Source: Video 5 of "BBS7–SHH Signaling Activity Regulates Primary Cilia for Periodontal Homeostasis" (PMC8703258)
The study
The authors compare periodontal ligament from human teeth with and without biting contact, then knock down BBS7, a component of the cilia-related BBSome complex, in cultured cells and test their behaviour.

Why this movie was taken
It is one of three tubule formation assays with GFP-labelled human umbilical vein endothelial cells (HUVECs; green shows the cells) seeded on Matrigel in a 96-well plate. The three conditions are control, BBS7 knockdown by lentiviral shRNA (shBBS7), and cyclopamine (Shh pathway antagonist, 10 µg/ml). The file number points to shBBS7, but no condition is printed in the frames, so the treatment is unsure. Single panel, confocal fluorescence, 10x objective, 37°C. The paper sets 0 h at 30 min after seeding. The printed clock runs from 0 to about 24 h 5 min over 145 frames, about 10 min apart. Scale bar 500 µm.

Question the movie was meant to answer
How do the endothelial cells arrange themselves on Matrigel over 24 h in this condition?

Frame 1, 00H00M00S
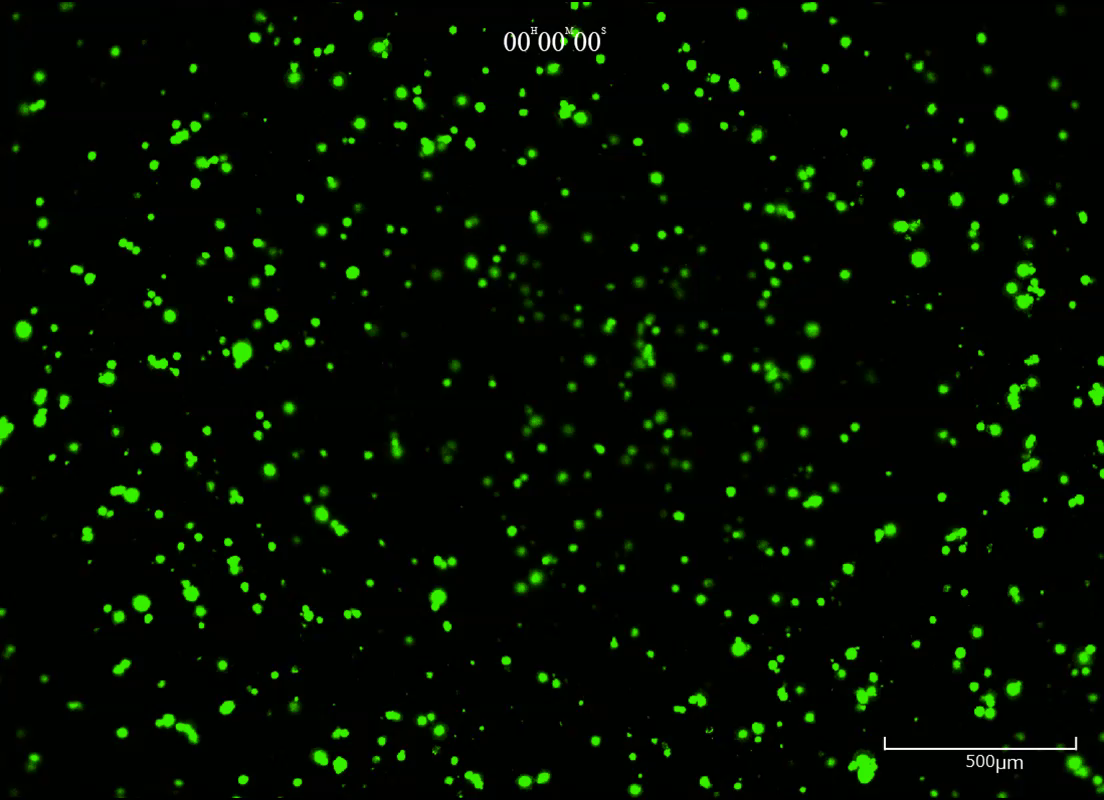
Human umbilical vein endothelial cells are resting on Matrigel, a soft basement-membrane gel rich in laminin and collagen IV. In other work, HUVECs on this matrix attach through integrins, spread, and pull on the gel with actomyosin. Neighbours sense that tension, elongate toward each other and join through VE-cadherin, so within hours scattered cells become cords enclosing open meshes, which later tend to thin, break and retract. The assay therefore tests adhesion, motility, traction and cell-cell contact more than proliferation. The paper's supplement lists this video as the shBBS7 well, so it asks whether losing BBS7 alters that self-assembly. BBS7 is a core subunit needed to build the BBSome, which in other cells helps Smoothened, the Shh signal transducer, reach the cilium (PMC3207910). Neither the knockdown, cilia nor Shh activity is visible here.

At 0 h, about 30 min after seeding, the cells are still in suspension shape: GFP fills compact, round bodies with no evident protrusions, so spreading has barely begun. Most are single, with some pairs and small clumps, probably from incomplete dissociation or chance settling, and no cords link them. The fainter, blurred cells near the centre probably lie at another height on the gel rather than expressing less GFP. Gaps between neighbours are often several cell diameters, which the cells must bridge to build a network. The control well starts with about 2.5 times as many labelled bodies, already crowded into contact around open gaps, so starting density as well as BBS7 differs between the wells.

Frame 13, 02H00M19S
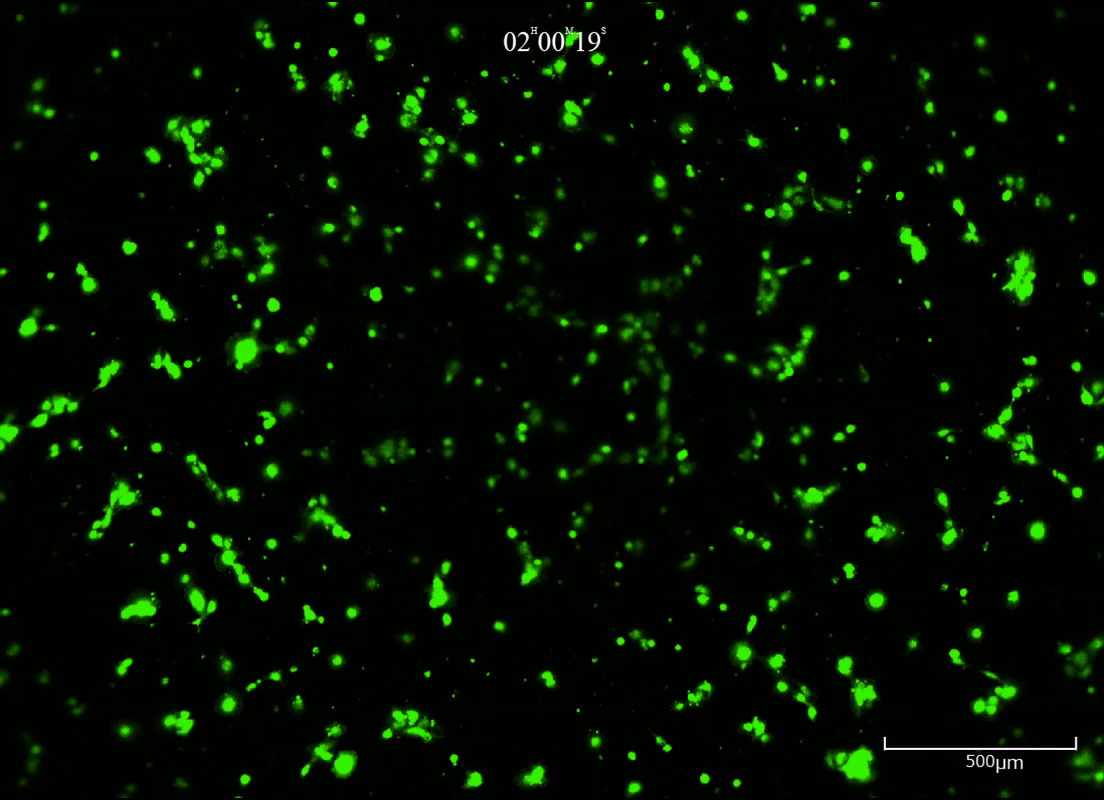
The endothelial cells have begun to assemble locally, with neighbours pulling together into clumps and short chains while the wide gaps stay mostly unbridged. Small groups tighten within the first 40 min. By about 1 h several have become chains, and over the second hour more cells stretch and extend thin processes toward neighbours. Because gathering starts before most cells visibly elongate, short-range traction through the gel and adhesion on contact probably drive this first step. Chemical attraction could also contribute, and the movie cannot separate them.

The dim central cells also line up, into a chain roughly 300 µm long, supporting the view that they are active cells at another height. There are fewer separate bodies mainly because cells merge, though some may have drifted out of focus. Many isolated cells remain round, probably weakly spread or lacking a close partner. No connected mesh exists yet. By the same clock the control cells already border round, open gaps, but they began far more crowded, so the slower pace here cannot be put down to BBS7 loss alone.

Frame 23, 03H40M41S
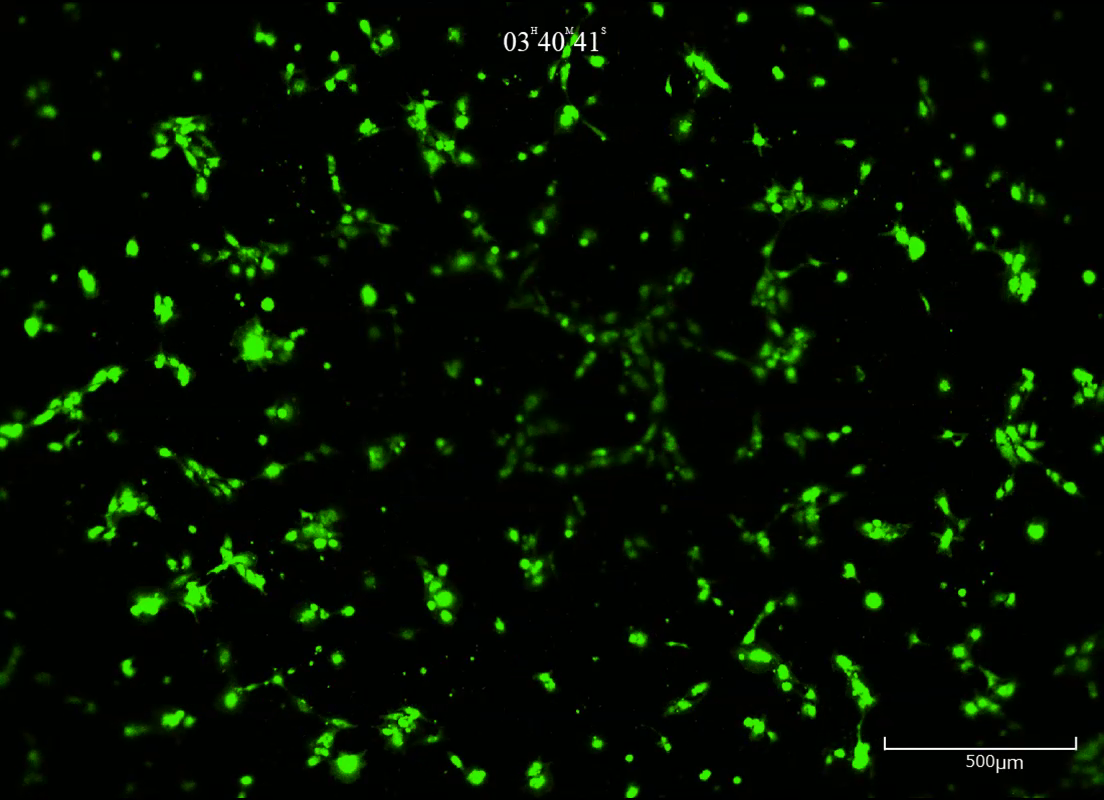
The endothelial cells are moving from local clumping to linking clumps, as more of them polarize, stretch and bridge gaps that were open at 2 h. At the left edge, two neighbouring groups share a thin tether by about 2 h 20 min. Cells then fill it, leaving a thicker cord by 3 h 40 min, so a narrow contact probably acts as a track for alignment and migration. The central cells now form a branched chain that reaches the cluster beside it, with its lower arm extending sideways.

Several clumps also become spiky or branched, with cells radiating outward. This suggests that adhesion to Matrigel and protrusion now compete with the cell-cell cohesion that kept the clumps compact. The change is gradual, which fits crawling and actomyosin traction better than growth in cell number.

Many single cells remain round, and few meshes are closed, so connection is still regional.

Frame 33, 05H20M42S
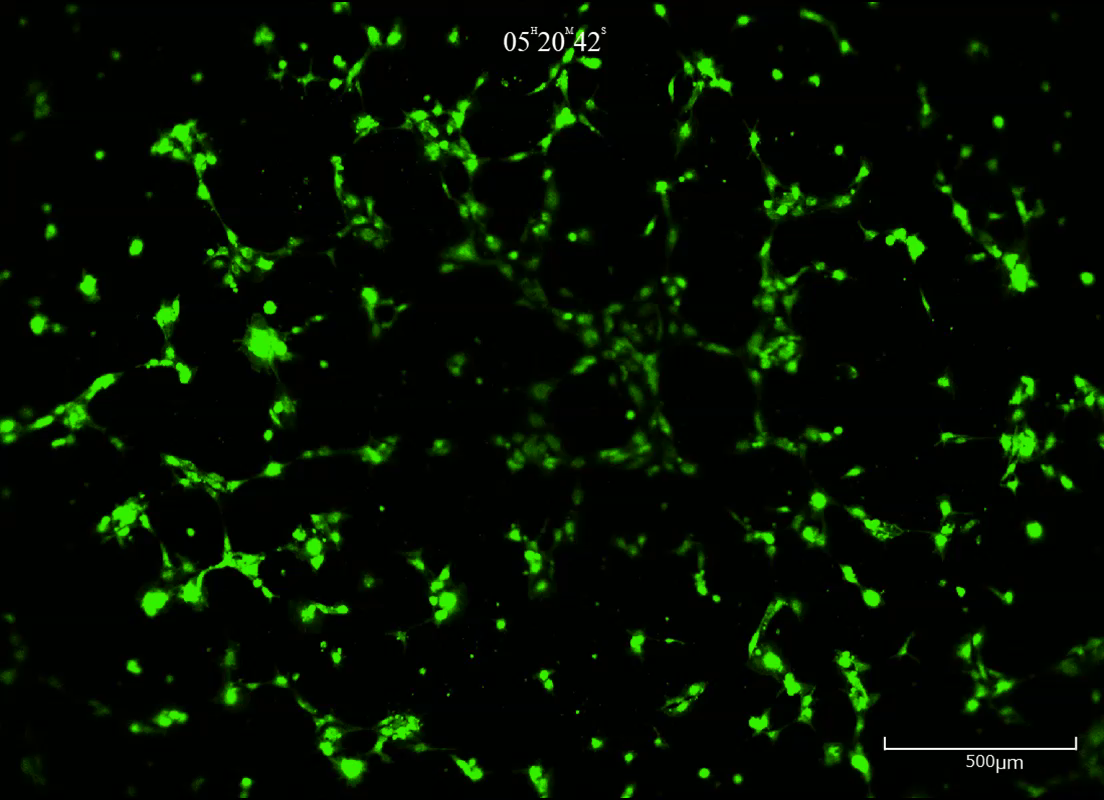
The endothelial cells are now wiring clumps into a wider network. Many clumps stay nearly in place and act as nodes, while cells at their margins stretch outward and join neighbours. In the upper left, cells string out from one clump over about an hour and reach the radiating group below by 5 h 20 min. The left-edge cord gains a thin link to its neighbouring group, and the spiky cluster below sends a fine process up to the elongated group. Because fine strands appear while the clumps hardly move, leader-cell protrusion, probably guided by tension in the gel, seems to make the links.

The central network also extends up to a large clump and, through the cluster beside it, downward by about 4 h 30 min, outlining large, mostly open meshes. Meanwhile its lower arm gathers into two aggregates with a gap between them, so contraction remodels cords even as others form. Many peripheral cells remain round and unrecruited.

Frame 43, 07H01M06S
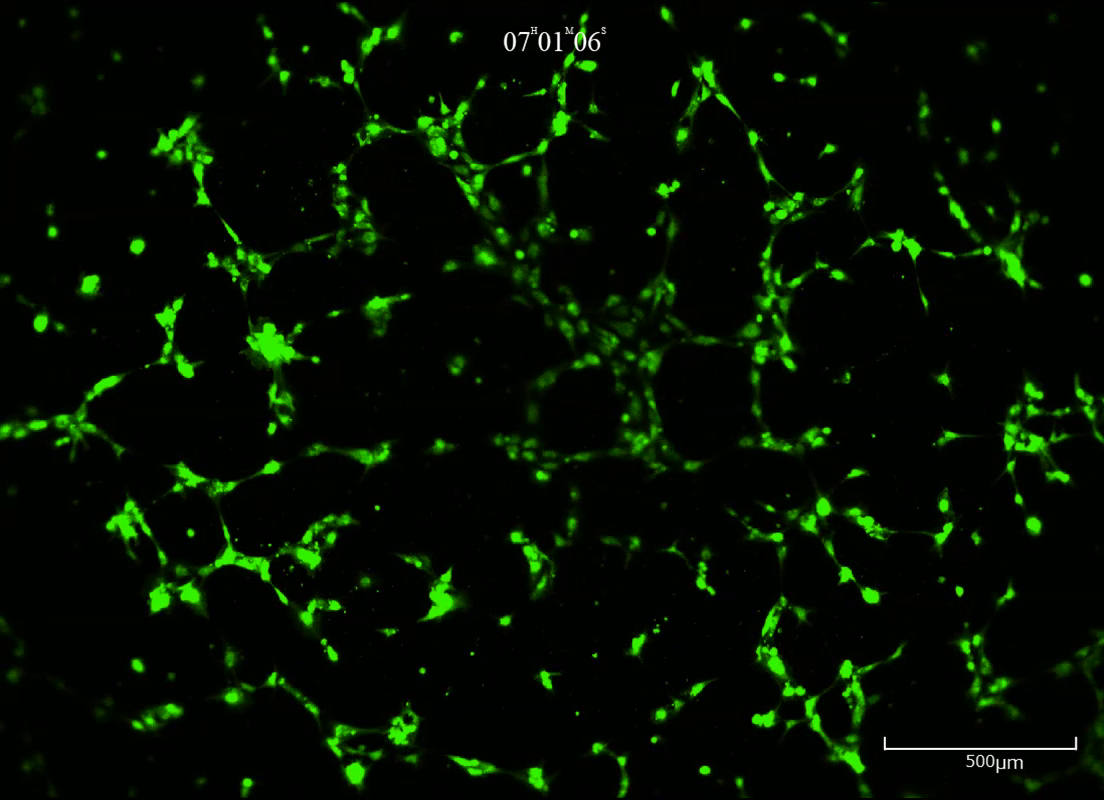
The endothelial cells are now closing links into loops, so local branches are becoming a network under shared tension. In the upper left, the radiating group joins its neighbour, which strings cells up to a small clump that itself joins the larger clump beside it. This chain is largely in place by about 6 h 10 min and ties the region to the central network. By 7 h the radiating group also sends a fine process toward the spiky clump below.

Cells re-bridge the gap in the central lower arm, so that split was temporary, and one mesh there is now nearly enclosed. On the right, new strands connect the top clump to the chain below and, late in the interval, two neighbouring clusters.

Several cords become straighter and smoother as cells elongate along them, which fits actomyosin pulling between anchored nodes, though force is not measured. Rounded single cells persist, especially near the left edge, and much of the lower field remains unlinked.

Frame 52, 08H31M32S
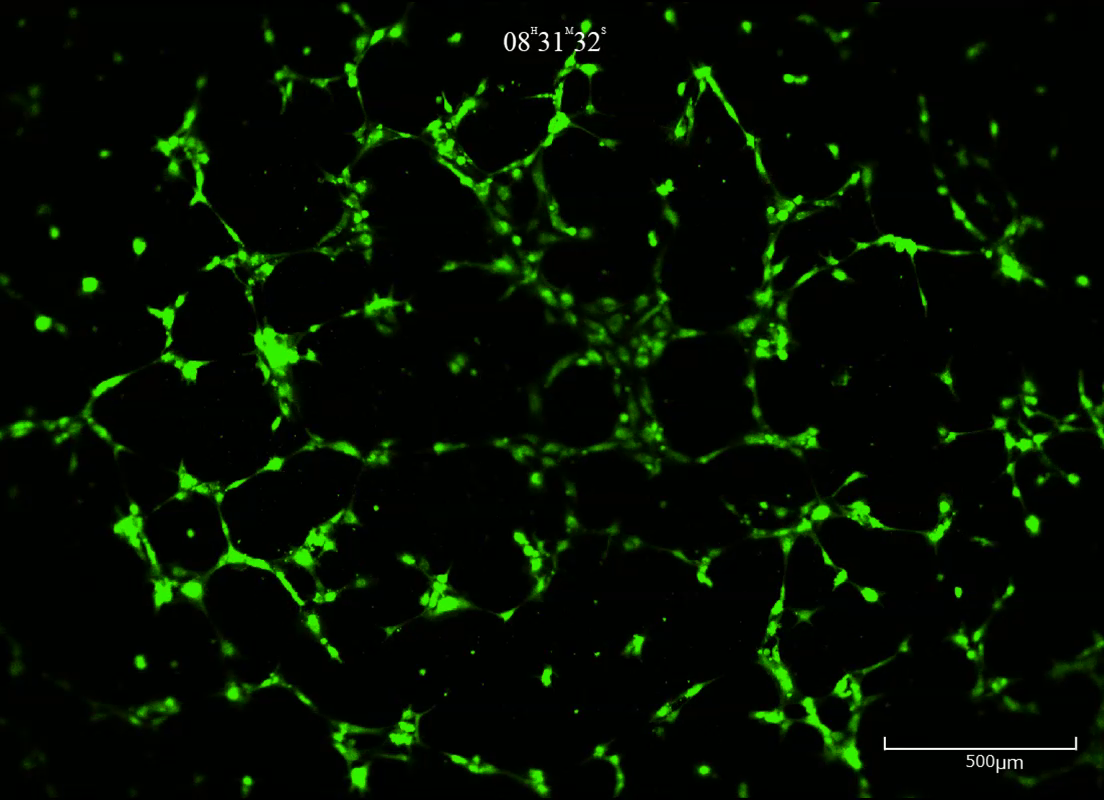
The endothelial cells are now joining regional networks, and the lower field is being drawn in. The spiky clump lengthens as cells occupy the thin bridge from the radiating group above, while its lower tail meets the horizontal cord by about 8 h 30 min. Filling of that bridge supports the idea that early contacts guide later cells. A stepping-stone cell now extends the horizontal cord's line toward the central network, but a clear gap still separates it from the left-hand part, so left and centre are tied mainly through the upper chain.

Below, the isolated bright clump links to its neighbour through a drawn-out cell, and that neighbour starts a thin chain along the lower centre. On the right, another strand bridges the central chain and the outer clusters.

Meanwhile the central cells pack into a broad, multicellular node, and the strand rising from it thins and breaks up, probably because tension redistributes the cells. Linking still outpaces loss. Rounded cells near the edges remain unrecruited, perhaps poorly attached or too distant to sense a neighbour.

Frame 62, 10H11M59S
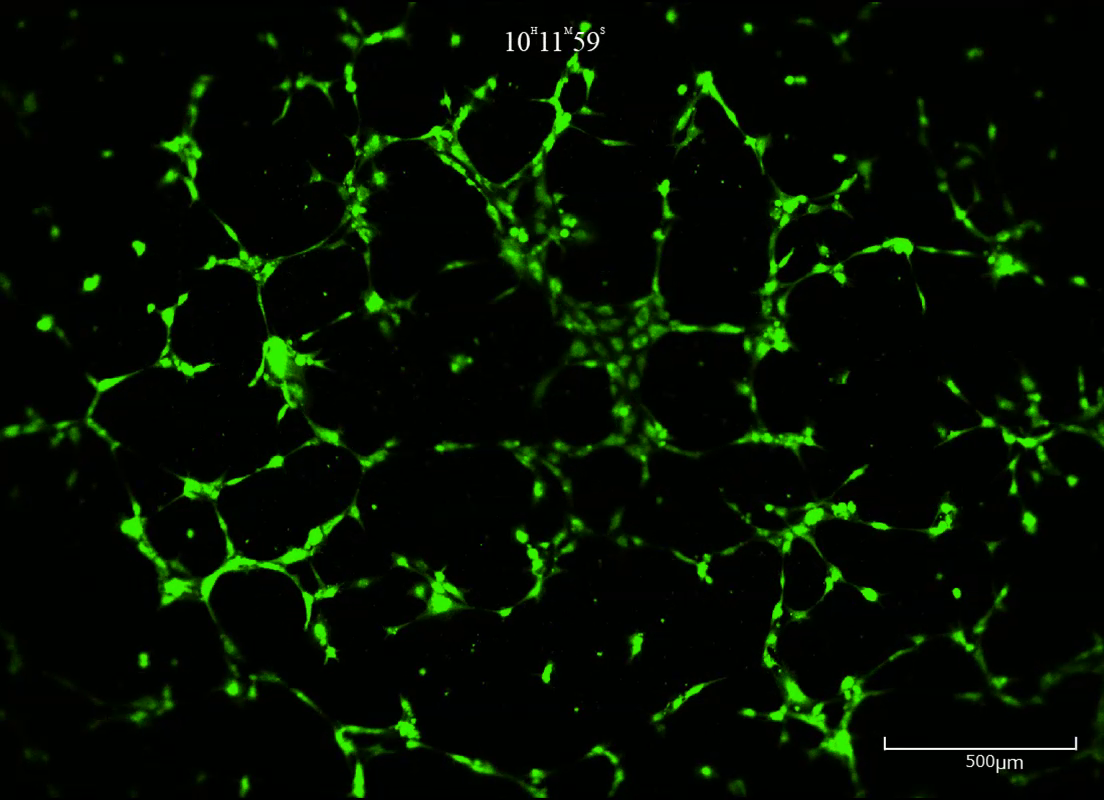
The endothelial cells are now consolidating their network: they close more meshes and tighten useful cords, while poorly anchored branches shrink or detach. In the upper left, a dangling clump gains a thin strand to the chain above it by about 9 h 20 min, enclosing a mesh. Below, the spiky cluster's cells spread along the radiating group's arm and link it to the horizontal cord. At the lower right, another process reaches the neighbouring group.

The central node's link to the right becomes straighter and denser, and its rising strand re-forms as a slender cord, so the earlier break-up was temporary. By contrast, the short branches beside the upper chain draw in or lose contact, and the upper-left strand opens a gap. The horizontal cord's gap also stays open, leaving the upper chain as the main tie between left and centre. Shared tension probably favours cords anchored at both ends, though force and adhesion are not measured.

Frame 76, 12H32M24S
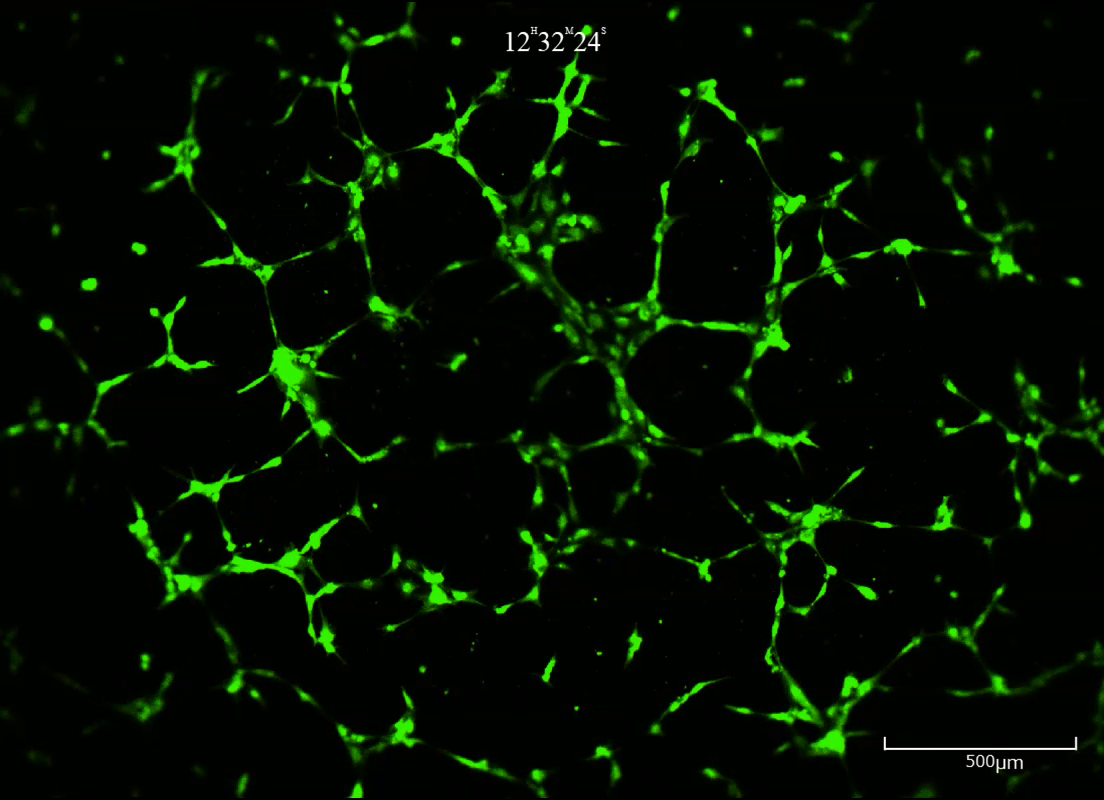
The endothelial cells are now rearranging their network under tension, extending a few long-range links while less supported meshes open. The broad central node narrows steadily as its cells elongate and line up into cords, so it behaves as a reservoir that its branches draw on. Above it, the right-hand cord's attachment slides down into a looser patch of cells, enlarging that mesh without breaking it.

By about 11 h 40 min, a clump on the left and the central chain reach each other through a single stretched cell between them, giving left and centre a second route; the horizontal cord's gap persists. The slender rising strand also meets the top clump's branch, closing a tall mesh, and the upper-left gap is re-bridged, so that break was temporary.

At lower left, however, the cells lose the link to the left-edge group by about 10 h 40 min, the arched cord draws into a short, thick band, and the strand tying its outer arm to the horizontal cord parts late in the interval, probably because contraction exceeds anchorage. Loss now accompanies linking. The control cells at this clock hold nearly all their mass in one connected mesh, but from a much denser start, so the difference cannot be assigned to BBS7 alone.

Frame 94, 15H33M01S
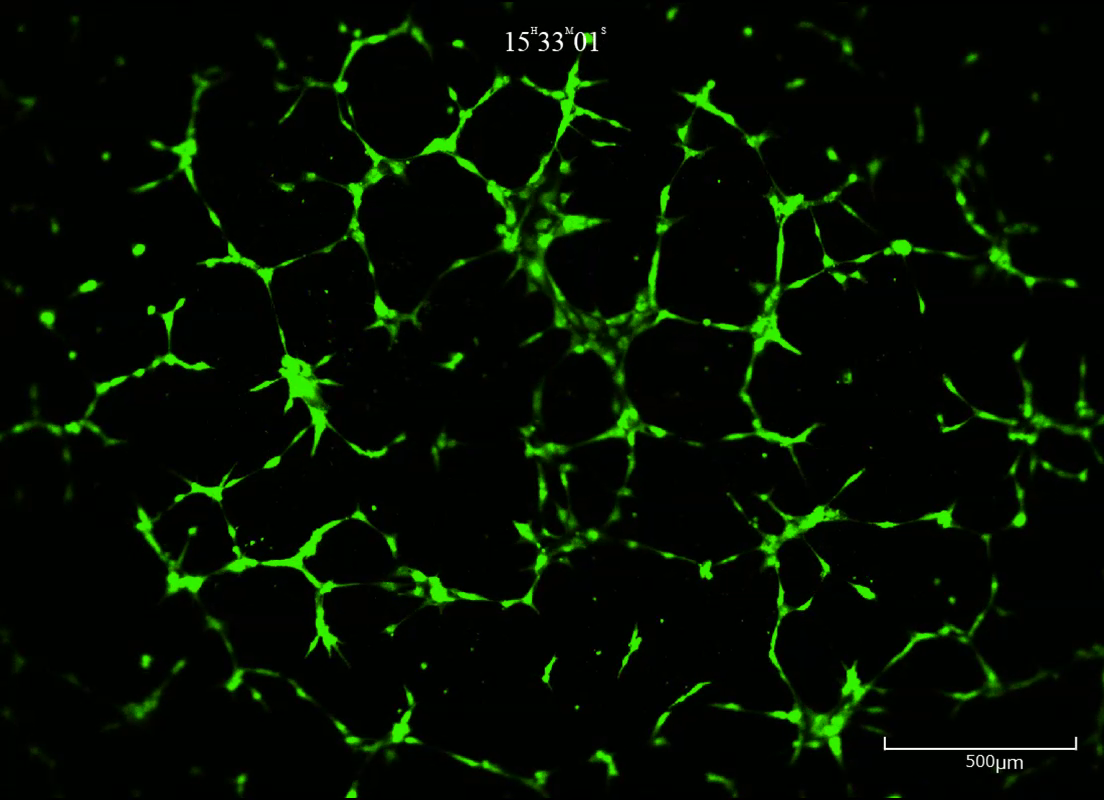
The endothelial cells are now trading some links for others: new meshes close where neighbours are near, while long, thinly populated spans thin or fail. Around the central node, a dim curved strand lengthens until it meets the patch of cells below, and a dangling branch beneath that reaches the lower chain, so two small meshes close by about 14 to 14.5 h. At the far lower right, another strand joins two groups across an open gap.

On the left, the cord between the large clump and the clump above and to its right thins and breaks by about 14 h. The clump tightens and turns spiky, which suggests that its cells retract when an anchor fails and then probe for new contacts. This cuts that clump's direct tie toward the centre. The horizontal cord's gap also widens as its stepping-stone cell loses its strand to the central network. Farther down, though, a separate lower cord firms up between the lower-left cells and the lower central chain, so left and centre gain a route there. The node's right-hand cord thins too, probably because cells leave it and few replace them. Overall, the framework holds, with losses now roughly matching gains.

